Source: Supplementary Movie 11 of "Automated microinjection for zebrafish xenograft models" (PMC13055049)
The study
The authors build a robot that injects dyes or human cancer cells into anaesthetised zebrafish larvae lying at random on an agarose plate, and test it at three body sites against manual injection.

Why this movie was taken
It records the fully automated mode at the perivitelline space (PVS), the narrow avascular space between the periderm and the yolk syncytial layer. The larvae are 2 days post-fertilization (line not stated); the needle holds a suspension of human MDA-MB-231 breast cancer cells. It is a recording of the robot's touch screen ("5. Injection" page), with one live camera view in the middle and buttons around it: unclog needle, skip one, stop injecting, pause. The robot has a low-magnification bottom camera for finding larvae and a 10x top camera for the needle and injection site, so the view can switch. Images are transmitted light; no fluorescent marker is shown. A counter gives the injection number out of 99, and "ZR" is a readout in mm. The red and blue overlay marks are not explained. No clock or scale bar.

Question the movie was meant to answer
How does the robot handle a larva and the needle in automated mode at this site, and where does the injected material go?

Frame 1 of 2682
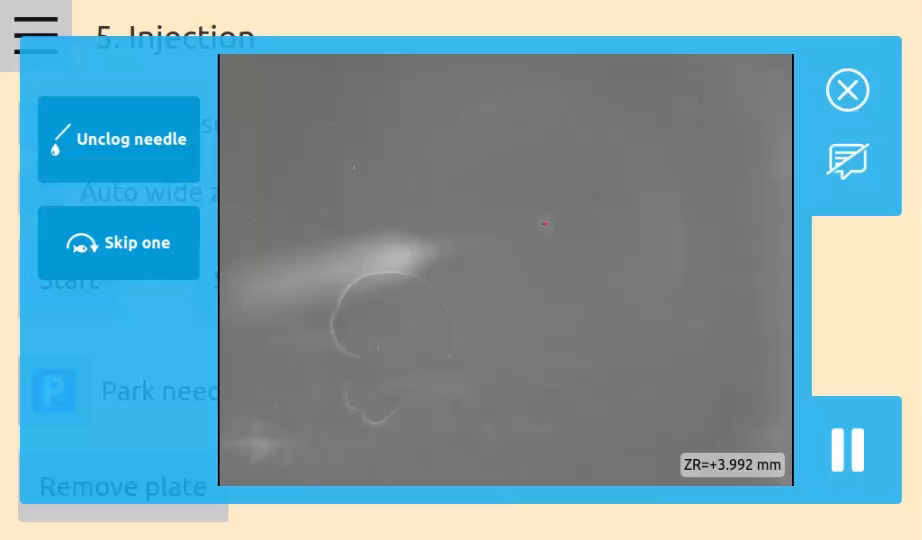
A zebrafish larva at 2 days post-fertilization still carries a large yolk, its food reserve, enclosed by the yolk syncytial layer and covered outside by the thin periderm. Between the two lies the perivitelline space, a narrow, avascular pocket. Human MDA-MB-231 breast cancer cells placed there should start outside the circulation, and in other xenograft work cells from this site can draw in host vessels or invade and spread. At this age the larva relies on innate immunity, because adaptive immunity is immature, so human cells are not promptly rejected. Anaesthesia suppresses the touch-evoked escape that would tear tissue against a needle. The test is whether the robot can cross the periderm and release cells in this pocket without piercing the yolk, where they would be lost to the intended site.

At present no injection is under way: I can identify no larva, yolk or cells in the field. The soft, tapering streak is probably the needle, out of focus and raised, which would fit ZR at +3.992 mm if that readout is needle height. The thin curved outlines are uncertain; they could be features of the agarose or liquid surface, and they lack the eyes, yolk and trunk that would mark a larva.

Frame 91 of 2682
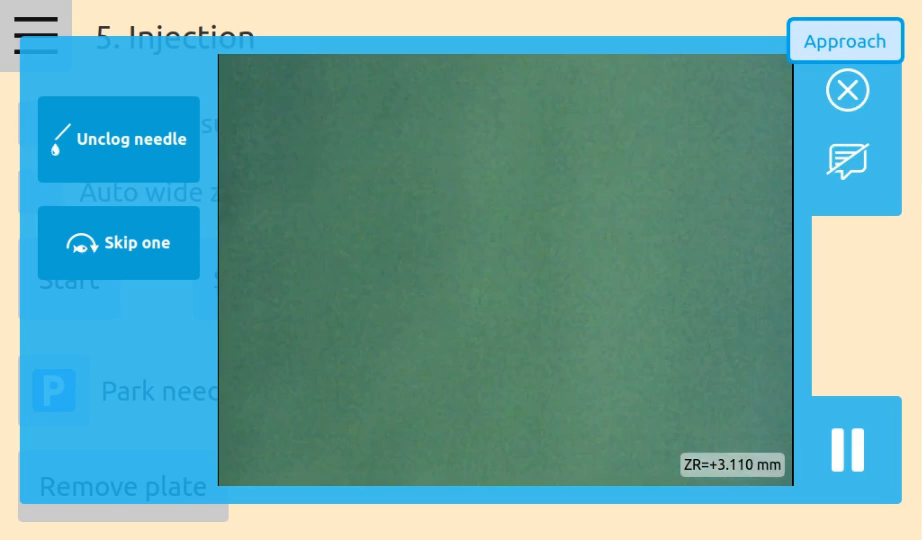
The first recognisable larva is now being brought under the needle, but its periderm has not visibly been touched and no cells have been released. It came into view lying still in a teardrop of fluid, its rounded head-and-yolk end in the broad part and its thin tail running toward the point. That shape is probably a meniscus wrapped around the body, where surface tension would help hold the anaesthetised larva on the agarose. The film also matters physiologically: at 2 days, zebrafish take up oxygen mainly through the skin, so it must stay wet.

The blurred streak stayed put while the curved outlines shifted, which supports its being the raised needle and places the outlines on the moving plate. The top camera then showed the needle tip at the cross mark. During "Approach", ZR fell from about +4.0 to +3.11 mm, but the view is now featureless, probably out of focus, so neither the tip's position nor the yolk's condition can be judged.

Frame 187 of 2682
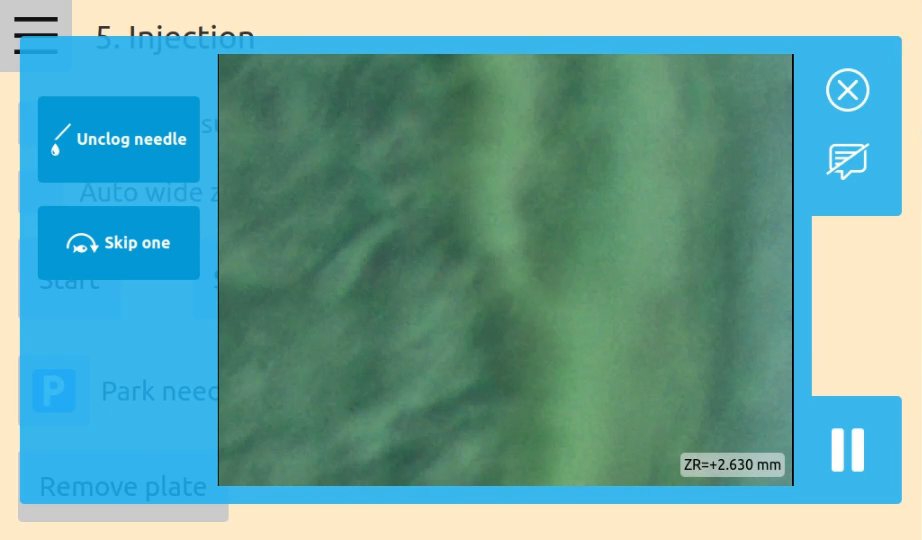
The larva appears to be lying still and uninjected while the robot focuses down through tissue, probably to find the height of the injection site. A mottled area and a smooth bright band beside it emerged from the blur in succession. Rounded features next to the band were sharpest near ZR +2.73 mm, the band's branching border near +2.68, and both had softened by +2.63. Since the border stayed roughly in place, changing focal depth explains this better than movement or deformation of the larva.

The mottled area is possibly yolk beneath the syncytial layer and periderm, with the band a margin of the body or yolk, but agarose or meniscus could also contribute. The perivitelline space cannot be told apart here; it is only a thin potential gap until fluid distends it. No needle entry or released cells are visible. I earlier suggested ZR was needle height; it clearly tracks focal height, whether or not the needle moves with it.

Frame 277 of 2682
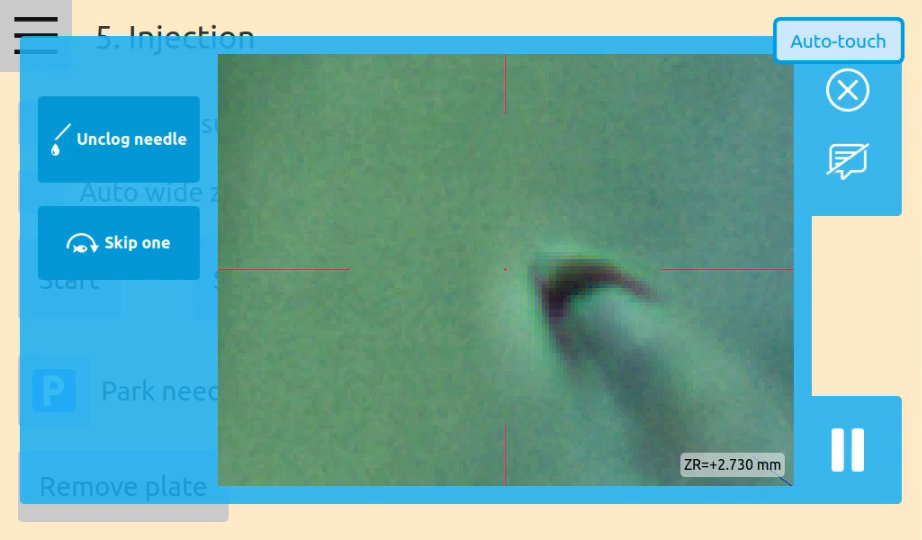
The larva remains intact as far as can be seen, and its yolk and trunk are now clear. The wider view shows a rounded, granular yolk that narrows toward the tail, where the yolk extension should begin. Beside it runs the trunk, crossed by the oblique boundaries of its segmented muscle blocks. This supports the earlier reading of the mottled area as yolk and makes the band the yolk-trunk margin. Its switch from bright to dark reflects changed lighting and focus.

The cross lay on that margin, probably marking the target region, but the perivitelline space itself is still not resolved. A small rounded lobe bulges from the margin into the yolk just headward of the cross; no injection has been seen, so it is probably part of this larva's normal anatomy. The blurred needle shadow overlapped the trunk from its dorsal side without denting it, which fits a needle held above the larva. Yolk and trunk then shifted together past the stationary needle, so the plate probably moved.

"Auto-touch" now shows the tip sharply over a featureless background. The needle's shadow lay over this same larva a moment earlier, so the background is probably its body, out of focus below the raised tip. I see no tissue puncture and no cells leaving the tip.

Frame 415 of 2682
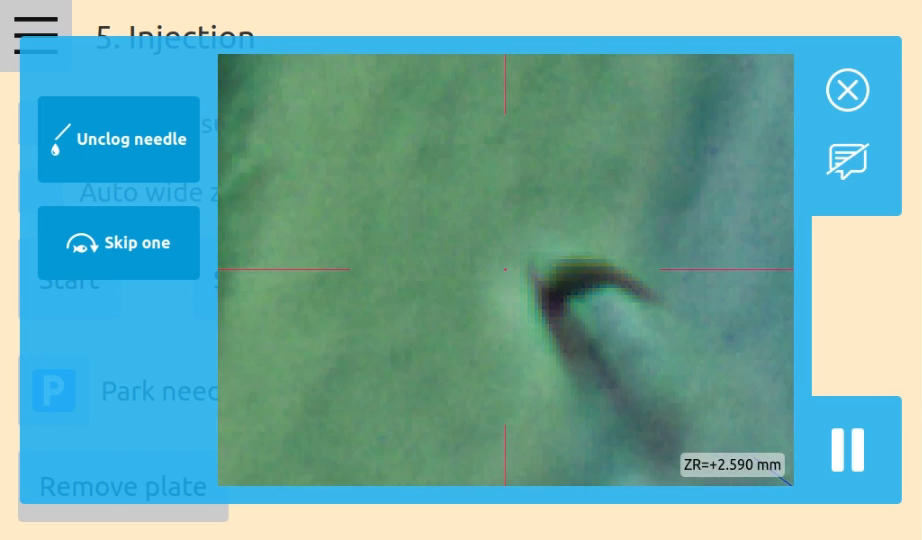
The larva is still uninjected as far as can be seen, but the needle is now closing on its body. The tip paused at ZR +2.73 mm, then descended in steps to +2.59 mm after the "Auto-touch" label cleared. The tip kept its position and sharpness while broad mottling and an oblique dark band gradually emerged beneath and beside it, so needle and focal plane are probably being lowered together toward the larva's surface.

The mottled side is probably yolk and the dark band its margin with the trunk, which would place the tip near the intended pocket. Contact is unproven. The periderm is thin and elastic, so it would be expected to dimple and pull nearby tissue before giving way, but I see no clear indentation or drag. No cells have visibly left the tip, and the perivitelline space has not visibly swollen.

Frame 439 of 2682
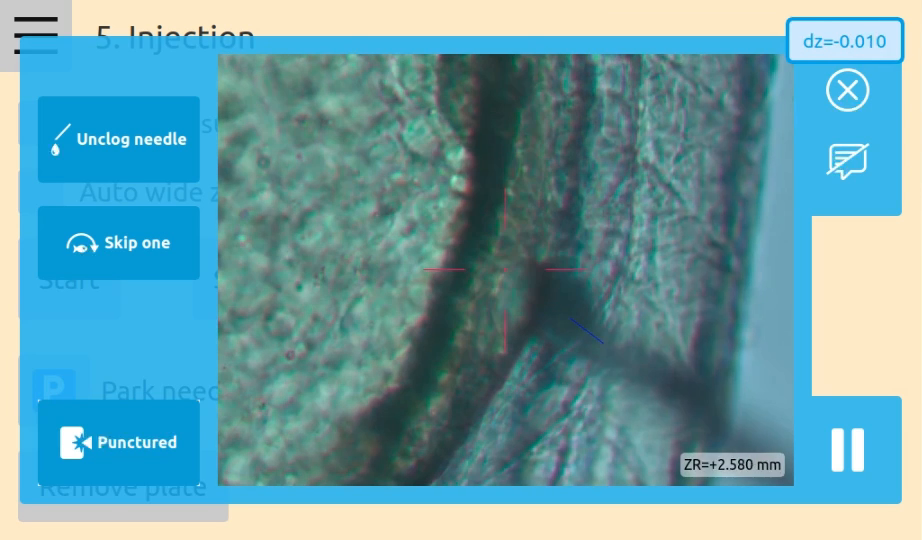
The needle is now poised over, and perhaps pressing into, the larva between yolk and trunk, still with no sign of cells released. With ZR fixed at +2.590 mm, the tip's outline partly dissolved and the tissue beneath gained texture and then held steady; refocusing or first contact with the periderm could both explain that. The wider view then showed granular yolk, its dark curved margin, a cellular strip, and the striated trunk muscle, with the needle shadow crossing the trunk from its dorsal side to end at that strip.

The mottled area I called yolk under the tip was therefore probably this strip, which may hold gut and vessel precursors beneath the skin.

The next 10 µm step, to +2.580 mm, left the tissue almost unmoved, as an elastic periderm might under slight load or if untouched. The "Punctured" button alone does not prove entry: the yolk edge is smooth, no yolk is leaking, and the perivitelline space has not swollen.

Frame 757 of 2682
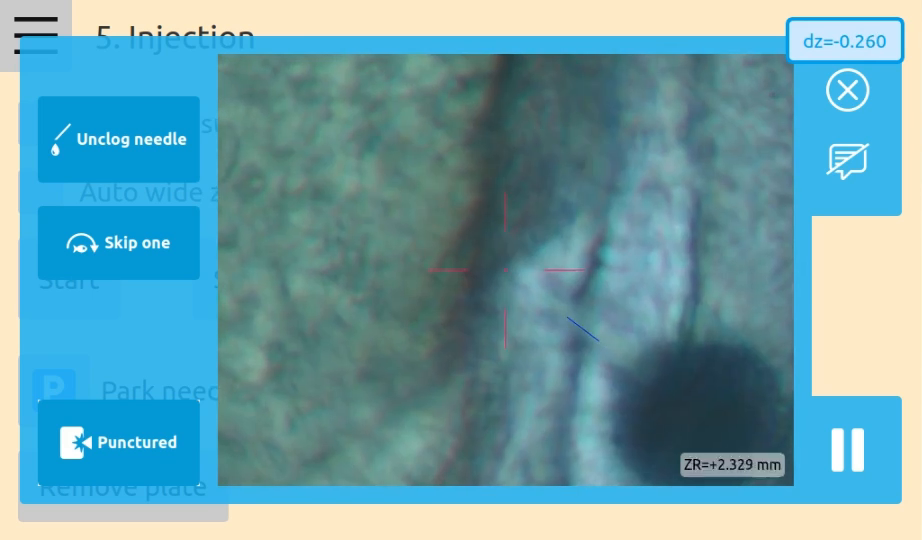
The needle is probably pressing the larva down and bending its soft surface, though whether the periderm has given way is unclear. After a pause at ZR +2.580 mm, it was lowered steadily to +2.329 mm. The trunk's outer edge shifted away from the yolk until it left the view, and the trunk tissue realigned; refocusing could sharpen or blur these tissues, but would not easily shift them, so the body is probably being flattened or rolled.

A dark disc appeared on the needle line, grew and moved back along the shaft, as an indentation in skin and fluid film would if it bent light away. A trapped bubble or leaked suspension remains possible, but the disc lies over the trunk, so it is poor evidence for cells in the perivitelline space.

An elastic periderm should recoil when pierced, and I see no sudden recoil. The yolk has blurred without visible leakage. "Punctured" stayed on screen throughout, so it cannot date entry.

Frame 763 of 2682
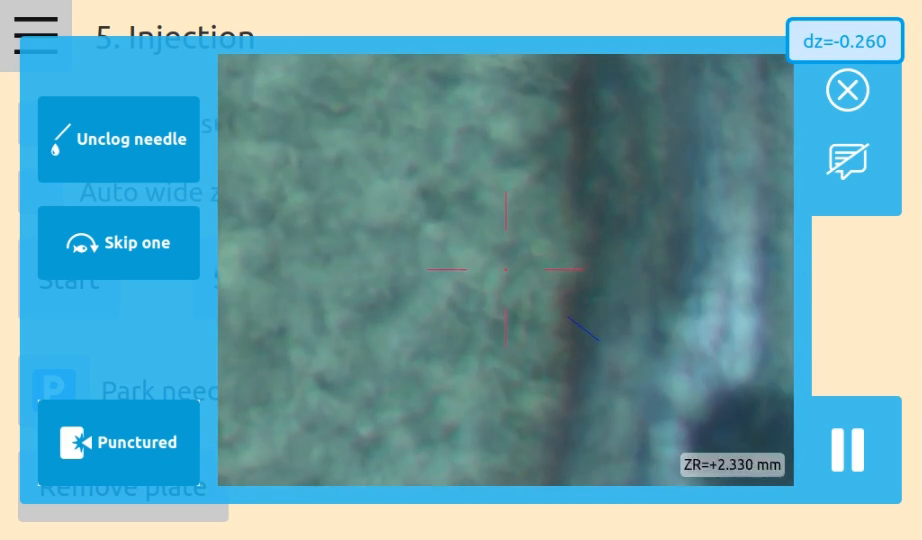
The larva's tissues have just sprung back abruptly, the first mechanical sign that the periderm may have given way. With the needle halted at ZR about +2.33 mm, 0.26 mm below where it began pressing, the yolk margin jumped toward the needle shaft within about two frames, then largely settled. It also straightened, the bright pucker beside the cross vanished, and the dark disc retreated along the shaft side. This uneven relaxation fits stored elastic strain being released as skin slides up over the needle, and supports the disc being partly an indentation.

A larva slipping or rolling under an unpierced tip could look similar, so puncture is probable, not proven. Granular yolk now lies beneath the cross. If the tip is still there, it could be in the perivitelline space overlying the yolk or inside the yolk; this top view cannot separate these depths. No yolk leakage, swelling or released cells are visible.

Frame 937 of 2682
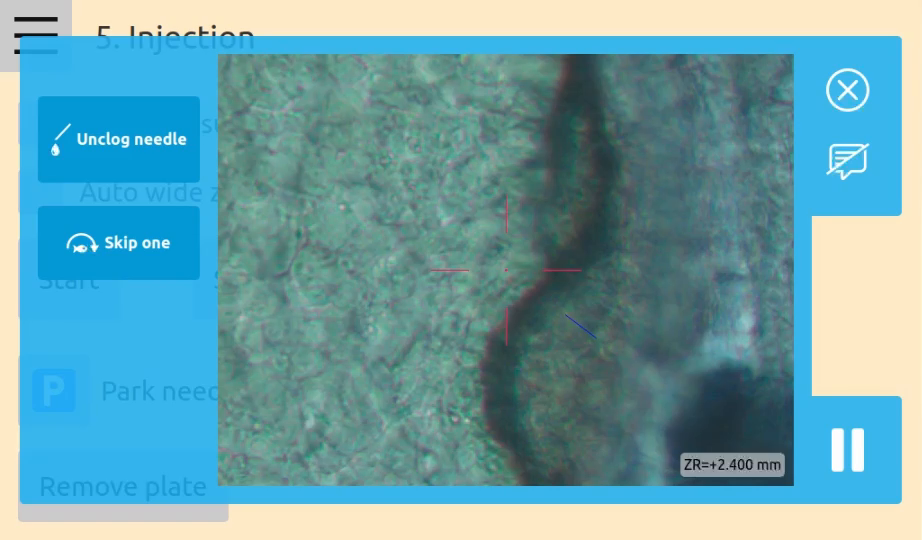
The injected suspension is opening a pocket between yolk and trunk, the best evidence so far that the periderm was pierced and the outlet lies outside the yolk. After the recoil the needle went down another 10 µm, to ZR +2.320 mm, and "Punctured!" appeared. This robot calls puncture from shifts in tissue landmarks, so the message reads the same recoil and is not independent proof. ZR then rose by 0.08 mm to +2.400 mm, and the yolk margin sharpened with a small notch near the needle line, perhaps where the withdrawing tip tugged tissue.

With ZR then fixed, the margin bowed into the yolk in steps, one with each count from 1 to 5, creeping back slightly between them. The total came to about 8% of the view's width on the tailward side of the needle line, and less headward. Stepwise movement locked to the counts fits separate pressure pulses, and refocusing cannot explain it. The yolk yields but keeps a smooth, continuous edge without visible leakage, as expected if the yolk syncytial layer is displaced rather than pierced. This makes my earlier concern about delivery into the yolk less likely.

The pocket is therefore probably distended perivitelline space. Its grainy contents may include MDA-MB-231 cells, but none is individually resolved. Dosing ended as "Stop injecting" lit at count 5, and the bulge has held since, so there is no obvious rapid leak.

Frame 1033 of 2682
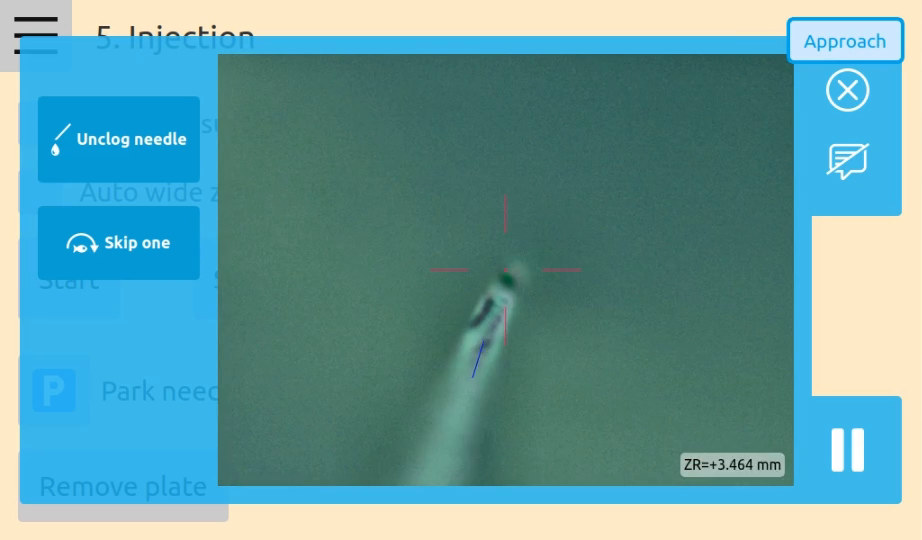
The robot has left the injected larva and is starting a new injection cycle, but withdrawal itself is not seen, so this interval cannot show whether the distended pocket stayed closed. In lacerated tail fins of older larvae, the epidermis contracts around the wound over about 15–20 minutes (PMC7721437); a needle track is smaller, but prompt closure here is only a guess.

The low-magnification view first showed the injected larva in its teardrop film, but that picture matches the one from before its injection, needle angle included. It is therefore probably a stored image and says nothing about the animal's present state. Next a larva lay in a rounded fluid film, and after the plate apparently shifted, another lay in a teardrop film, its head and round yolk in the broad part and its tail toward the point. Neither can confidently be identified as the injected animal, and the pocket is too small to recognise at this scale.

The raised needle is empty of visible host tissue, but dark inclusions lie inside its tip. They could be clumped MDA-MB-231 cells, debris, air or the lumen itself; clumps would make doses uneven. The needle has been rotated to enter along a different line, probably to suit the next larva. During "Approach", ZR fell to +3.464 mm with no tissue yet in focus.

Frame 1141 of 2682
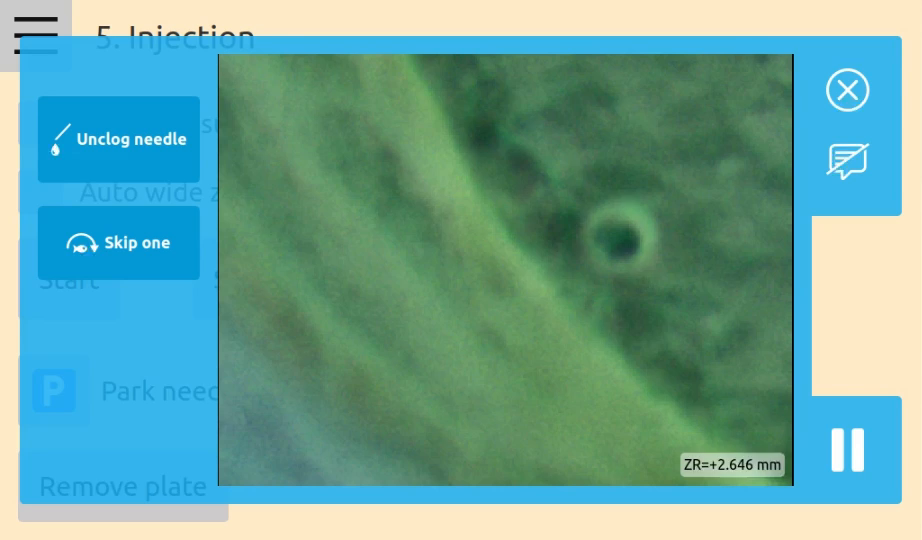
A larva is now under the needle, still apparently uninjected, while the robot focuses down through its body to set the new target height. Granular, probable yolk gained detail near ZR +2.75 mm, and its border with a smooth, faintly streaked band of probable trunk became crisp near +2.64 mm. Because that border stayed roughly in place, the larva seems still, and the sequence reads as depth: the yolk bulges above its junction with the trunk. The edge is a smooth curve without the earlier bulge, which fits an uninjected perivitelline space.

A round body beside this margin changed from evenly bright to dark-centred as focus stepped from about +2.65 down to +2.62 mm, and it kept the dark centre after focus returned to +2.646 mm. This fits a refractile sphere acting as a lens, possibly a lipid droplet in yolk or a trapped bubble, and its change does not mean growth. An unidentified cell or surface debris remains possible, but no needle is visible here to suggest that cells were just released.

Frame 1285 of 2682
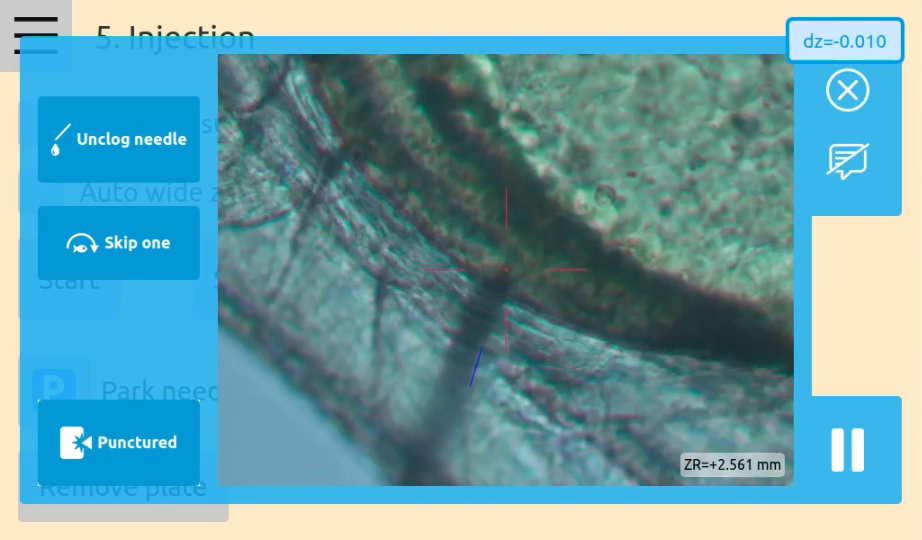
The second larva is being lined up for injection at its yolk–trunk margin, still without clear puncture or cell release. The wider view resolves chevron-shaped muscle blocks beside granular yolk, confirming that the smooth band was trunk. Trunk, yolk and nearby debris first shifted together past the stationary needle, so the plate probably moved the intact animal into place.

The needle then came down from ZR +2.670 to +2.561 mm, while an oblique tissue margin gradually emerged beneath an unchanged tip, consistent with approach. Its shadow now crosses the trunk and ends at the strip bordering the yolk. The muscle boundaries show no clear buckling and the yolk edge stays smooth, so the periderm is either untouched or only lightly loaded, despite the "Punctured" button. The perivitelline space shows no local swelling.

Several round, refractile features within the yolk make a yolk inclusion the likelier identity of the earlier sphere. Dark material at the tip could be bevel optics rather than clumped cells.

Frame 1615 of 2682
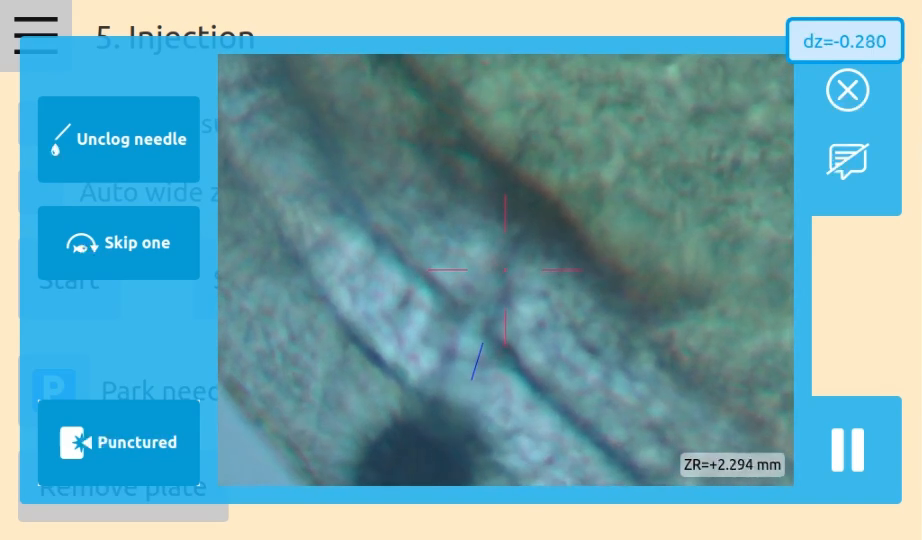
The second larva is resisting the needle by deforming, and its skin shows no clear sign of giving way. After a pause with the tissue unchanged, the needle went steadily down from ZR +2.560 to +2.294 mm. The trunk's outer edge shifted away from the yolk, while the yolk margin came to lie closer to the cross and then blurred. The body is therefore probably being flattened or rolled, though part of the change is focus: the muscle boundaries faded and a pale longitudinal band with dark edges, possibly the notochord, came into view.

The dark disc returned early in the descent, enlarged and retreated along the shaft as in the first larva. This repetition with loading favours an indented skin and fluid film over leaked suspension, although a bubble remains possible.

The first larva recoiled after about 0.26 mm; this one has taken a similar descent without visible recoil, so its elastic periderm may still be storing strain. Quiet entry cannot be excluded. I see no yolk leakage, perivitelline swelling or released cells.

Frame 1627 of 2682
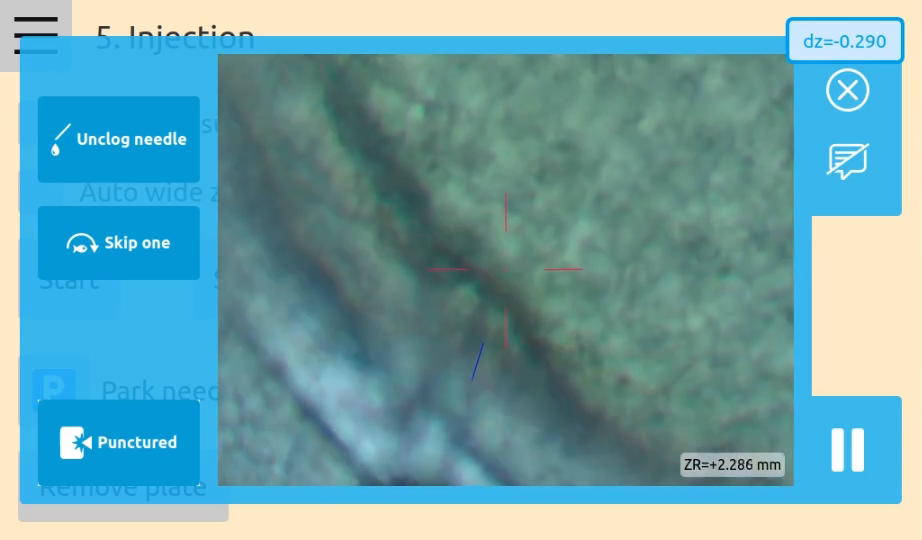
The second larva has begun to yield: its body slid abruptly up the needle shaft, probably because the periderm gave way and released stored strain. The needle went down only another 8 µm (ZR +2.294 to +2.286 mm), yet the yolk margin, trunk bands and dark disc all moved toward the shaft side, in two quick steps within about ten frames, far more than that small descent should produce. The band beside the cross first broke into an offset and a rounded pucker at the needle line, suggesting tissue locally caught or dragged by the needle, before it faded.

This came at dz -0.280 mm, close to the first larva's -0.260, so similar skin may be failing at a similar strain. Rolling remains a real alternative, because the trunk edge had already been drifting this way under load, and focus has changed too.

Granular yolk now reaches the cross, so the tip could lie over or in it. I see no leakage, perivitelline swelling or released cells.

